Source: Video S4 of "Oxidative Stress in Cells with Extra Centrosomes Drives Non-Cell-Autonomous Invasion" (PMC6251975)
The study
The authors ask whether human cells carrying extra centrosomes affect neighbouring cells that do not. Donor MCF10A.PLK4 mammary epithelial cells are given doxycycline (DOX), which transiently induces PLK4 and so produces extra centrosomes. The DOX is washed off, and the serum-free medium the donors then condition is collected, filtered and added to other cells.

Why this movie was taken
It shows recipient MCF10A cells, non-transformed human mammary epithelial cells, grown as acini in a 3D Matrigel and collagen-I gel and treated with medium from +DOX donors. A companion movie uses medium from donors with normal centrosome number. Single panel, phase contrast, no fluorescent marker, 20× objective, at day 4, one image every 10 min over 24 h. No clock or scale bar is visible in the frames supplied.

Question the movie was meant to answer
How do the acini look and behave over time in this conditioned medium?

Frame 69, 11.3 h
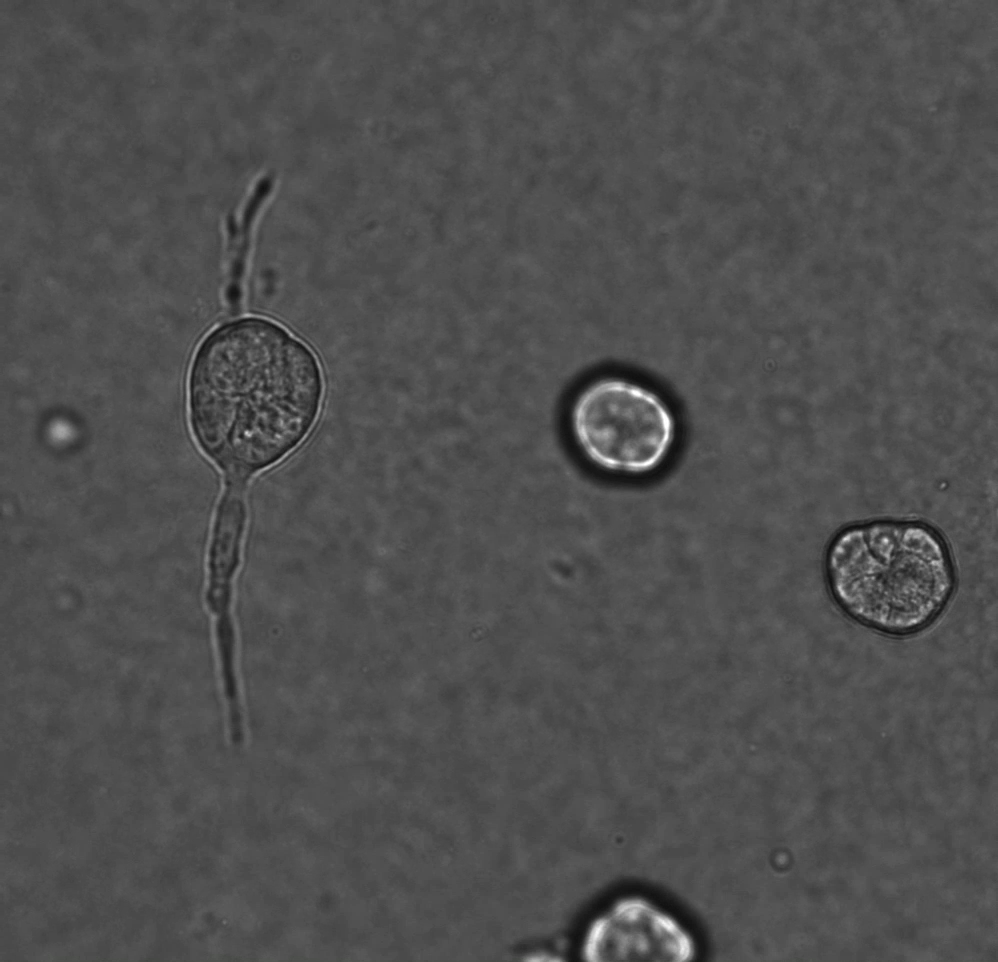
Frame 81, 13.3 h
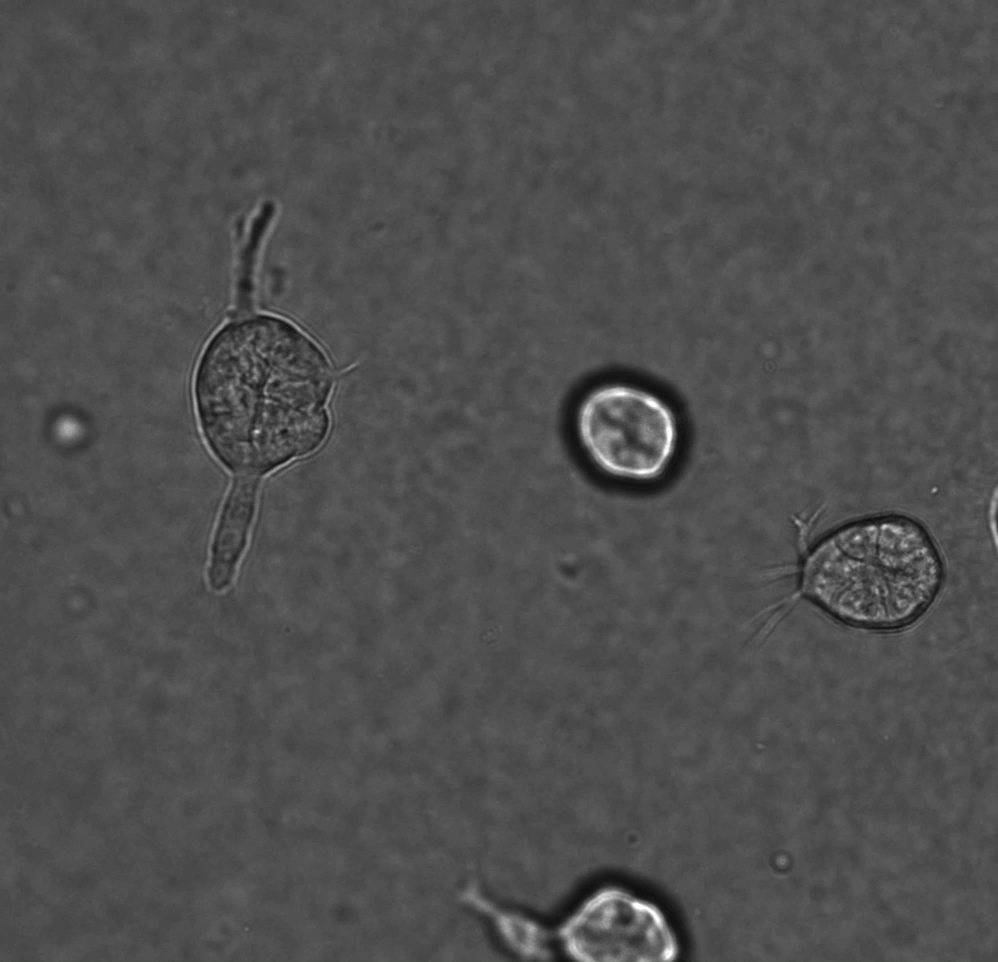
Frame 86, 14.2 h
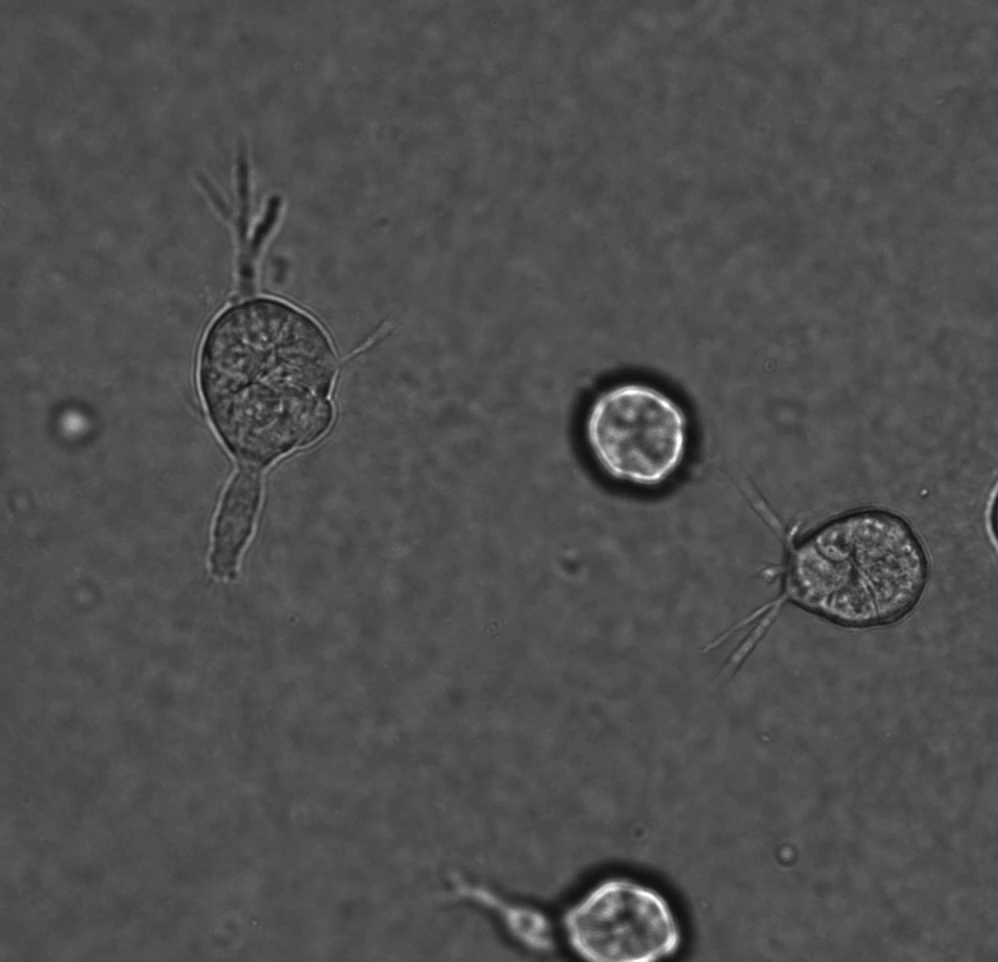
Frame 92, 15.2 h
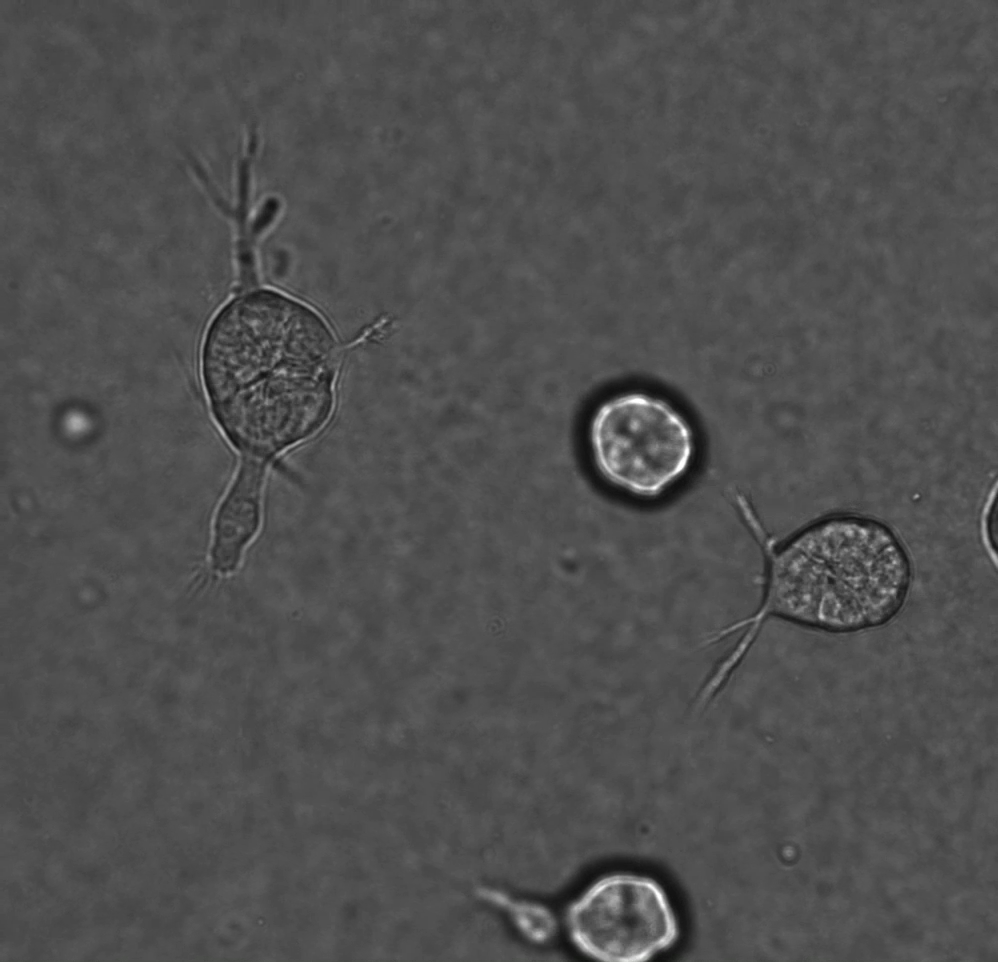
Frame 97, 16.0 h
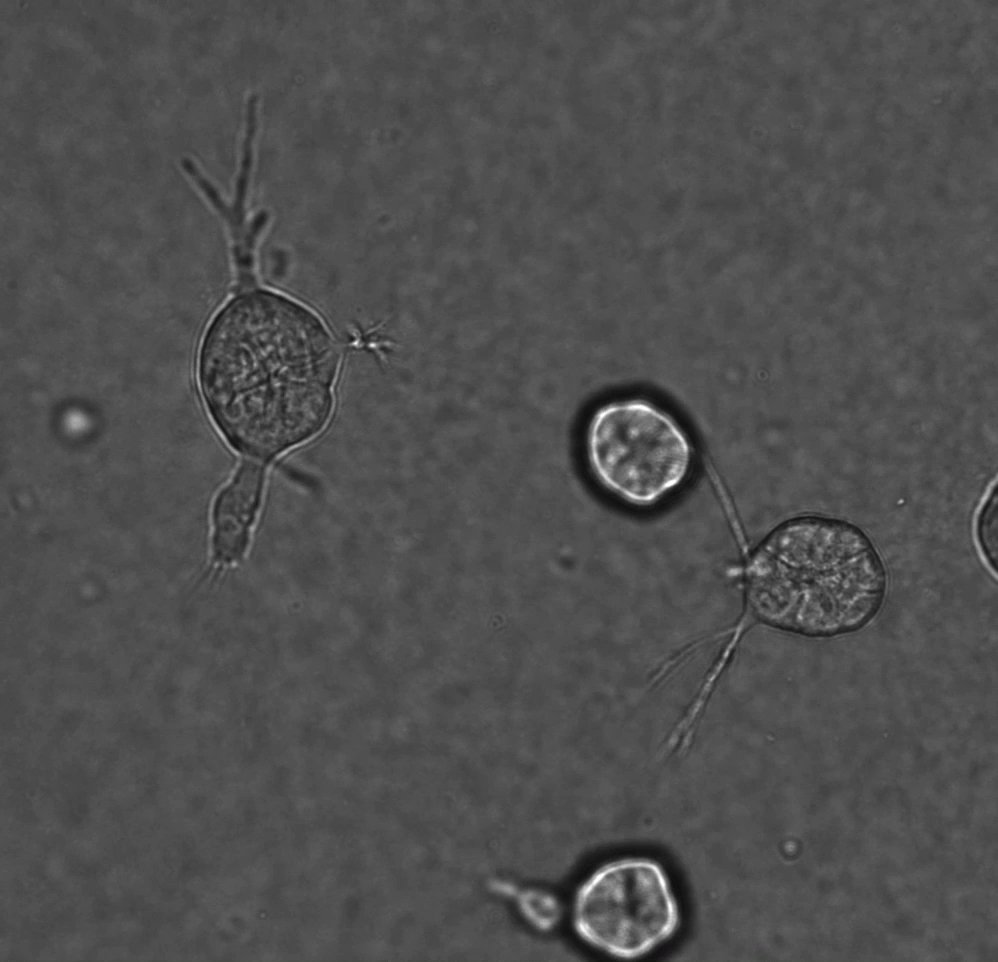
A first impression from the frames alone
Acini put out a new process on the side opposite to the one being pulled or contacted. Three acini show the same geometry. The acinus beside the central one is carried outward with its gel until about 11.3 h, then grows its first fan on the opposite, trailing face by 11.7 h. The central acinus is reached by its neighbour's upper process at about 15.7 h and grows a spike on the far face by about 19.0 h. The lower-edge acinus becomes coupled by about 18-18.7 h and grows a process from its opposite pole at about 21.3-21.8 h, where none showed at 21.0-21.2 h. The two contact cases share a lag of roughly 3 h. In other systems, local pull on cadherin in single embryonic cells induces protrusion on the opposite side. A whole-acinus version would let invasion pass through a gel as a mechanical relay, first pulled and then pulling onward. This is inference: three cases, no force control, and the central spike also faces the large acinus's fan, so attraction toward that fan could explain it.

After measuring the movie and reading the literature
Contacted acini often sprout on the far side
Six of eight small balls of human breast cells that were touched by a neighbour later carried an invasive arm on roughly the opposite side, but untouched balls also grow arms at opposite ends, so these movies do not show that the touch or pull causes it.

No experiment here tests cause: nothing was pulled on purpose, fibres and force were not imaged, and I scored angles by eye, unblinded. What follows is geometry and timing.

MCF10A acini in medium from cells with extra centrosomes send out thin processes, reach one another and strain the gel. The three reported events are in the pixels, with one correction. The right acinus was carried about 83 px right by frame 67 while the empty gel moved with a gradient, and hairs appeared on its trailing face at frames 70-73. The lower acinus, also carried, sprouted on its trailing side at 66-69 and, after contact at about 107-109, from its bottom at 128. The central acinus was carried too, with no trailing process. After contact it first budded on the contacted side (102-104) and only then put a spike on the far side (115-116), aimed within 5 degrees of an approaching fan.

The 44 h companion mmc7 adds six contacts. Four acini later had a far-side process, two of them within about 2 h; two had none, one for over 22 h. Over both movies six of eight contacted acini were eventually far-sided at 143-180 degrees, but only three of eight made their first new process there (p=0.22). Against random directions, six of eight gives p=0.03 if each acinus makes two processes and 0.14 if it makes three; a 145-degree cut gives 0.11 and 0.31. Lags of about 1.3 to 10 h contradict a common 3 h delay.

The strongest argument against a relay is that five acini nobody had touched also had roughly opposite poles, 129-167 degrees apart, not clearly different from contacted ones (p=0.10). The control movies contain no contacts and cannot test the idea.

Fig S1C of the source paper shows stills of this very movie and points at invasive acini and at a cell moving through a process; neither panel nor legend mentions side, contact or pull. Its 0 h still already shows the large acinus with processes at both ends. The nearest paper I opened, on TPA-treated MCF10A acini, describes bridges and aggregation with processes in all directions; another shows collagen alignment guiding MCF10A elongation.

Verdict: far-side processes after contact are real and frequent in these two +DOX movies. Ordinary bipolarity along strained gel, plus growth toward neighbours, is the likelier reason. A bead pull on isolated acini, or blind scoring of many contacted and uncontacted acini, would decide.

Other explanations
1. FORCE RELAY (pull or contact on one face induces the far process): about 20%. For: 6 of 8 contacts later far-sided; 2 of 3 carried acini sprouted on the trailing face. Against: 2 of 8 contacted acini grew none (one over 22 h; one about 6 h); the first new process was far-sided in only 3 of 8 (p=0.22 at the 143-degree cut, 0.48 at 145), while one was on the contacted side and two lateral (77, 89 degrees); lags run from about 1.3 to 10 h, so the shared 3 h lag fails; the central acinus was carried without a trailing process. The 6 of 8 is fragile: with one random process per acinus p=0.001-0.004, with two 0.03-0.08, with three 0.14-0.27, and at a 145-degree cut (5 of 8) 0.009, 0.11 and 0.31. Many acini had several processes, so the two- or three-process null is the fair one.

2. ATTRACTION TO A NEIGHBOUR ON THE FAR SIDE: a strong contributor, counted within the 70%. For: the central spike aims within 5 degrees of a fan tip; the mmc7 upper acinus grew down (frames 160-174) as a process rose toward it; the mmc7 left small acinus grew toward the next acinus. Against: the mmc7 lower-left acinus had no visible target. Lower-edge acinus: far side off-frame, cannot tell.

3. FOCUS OR FIELD ARTEFACT as a full account: about 10%. For: the right acinus changes focus; the lower acinus is cut by the frame and haloed. Against: processes lengthen for hours and deform outlines. It could still shift onset times.

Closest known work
Nearest opened: PMC3944432 (passages). TPA-treated MCF10A acini at day 4, imaged every 10 min: protrusions form bridges between neighbours, followed by aggregation. Same: cells, bridging, acini drawn together. Differs: TPA inducer; protrusions 'extended in all different directions', also from acini that stayed single; no side-relative-to-contact analysis. It speaks against a strict opposite rule.

PMC3972096 (opened by passages): MCF10A in collagen/Matrigel; local collagen alignment needed for elongation and branching; neighbouring structures join along aligned fibres. No contact-then-far-side timing.

PMC2913244 (not opened, abstract start): neural crest cells, contact inhibits protrusion there and promotes it at the free edge; single-cell scale.
PMC11360141 (not opened, abstract start): Xenopus mesendoderm cohesotaxis, embryo cells.
Recalled papers on cadherin-keratin pull and on mechanically interacting acini did not come up and remain leads.

Left as new: only the far-side timing in a few whole acini, cause unproven.

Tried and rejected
- Stage drift as the cause of the outward carriage: rejected, background displacement is graded.
- Shared 3 h lag: rejected, about 1.3 to 10 h.
- 'New process always opposite': rejected, 3 of 8 as first new process, 1 near-side, 2 lateral, 2 none.
- Contacted versus uncontacted pole angles: no clear difference, p=0.10.
- Random-angle nulls: result depends on the cut and on processes allowed per acinus.
- Automatic tracking of the central acinus after frame 91 failed as outlines merged; angles read by eye.
- Controls as a negative: unusable, no contacts.

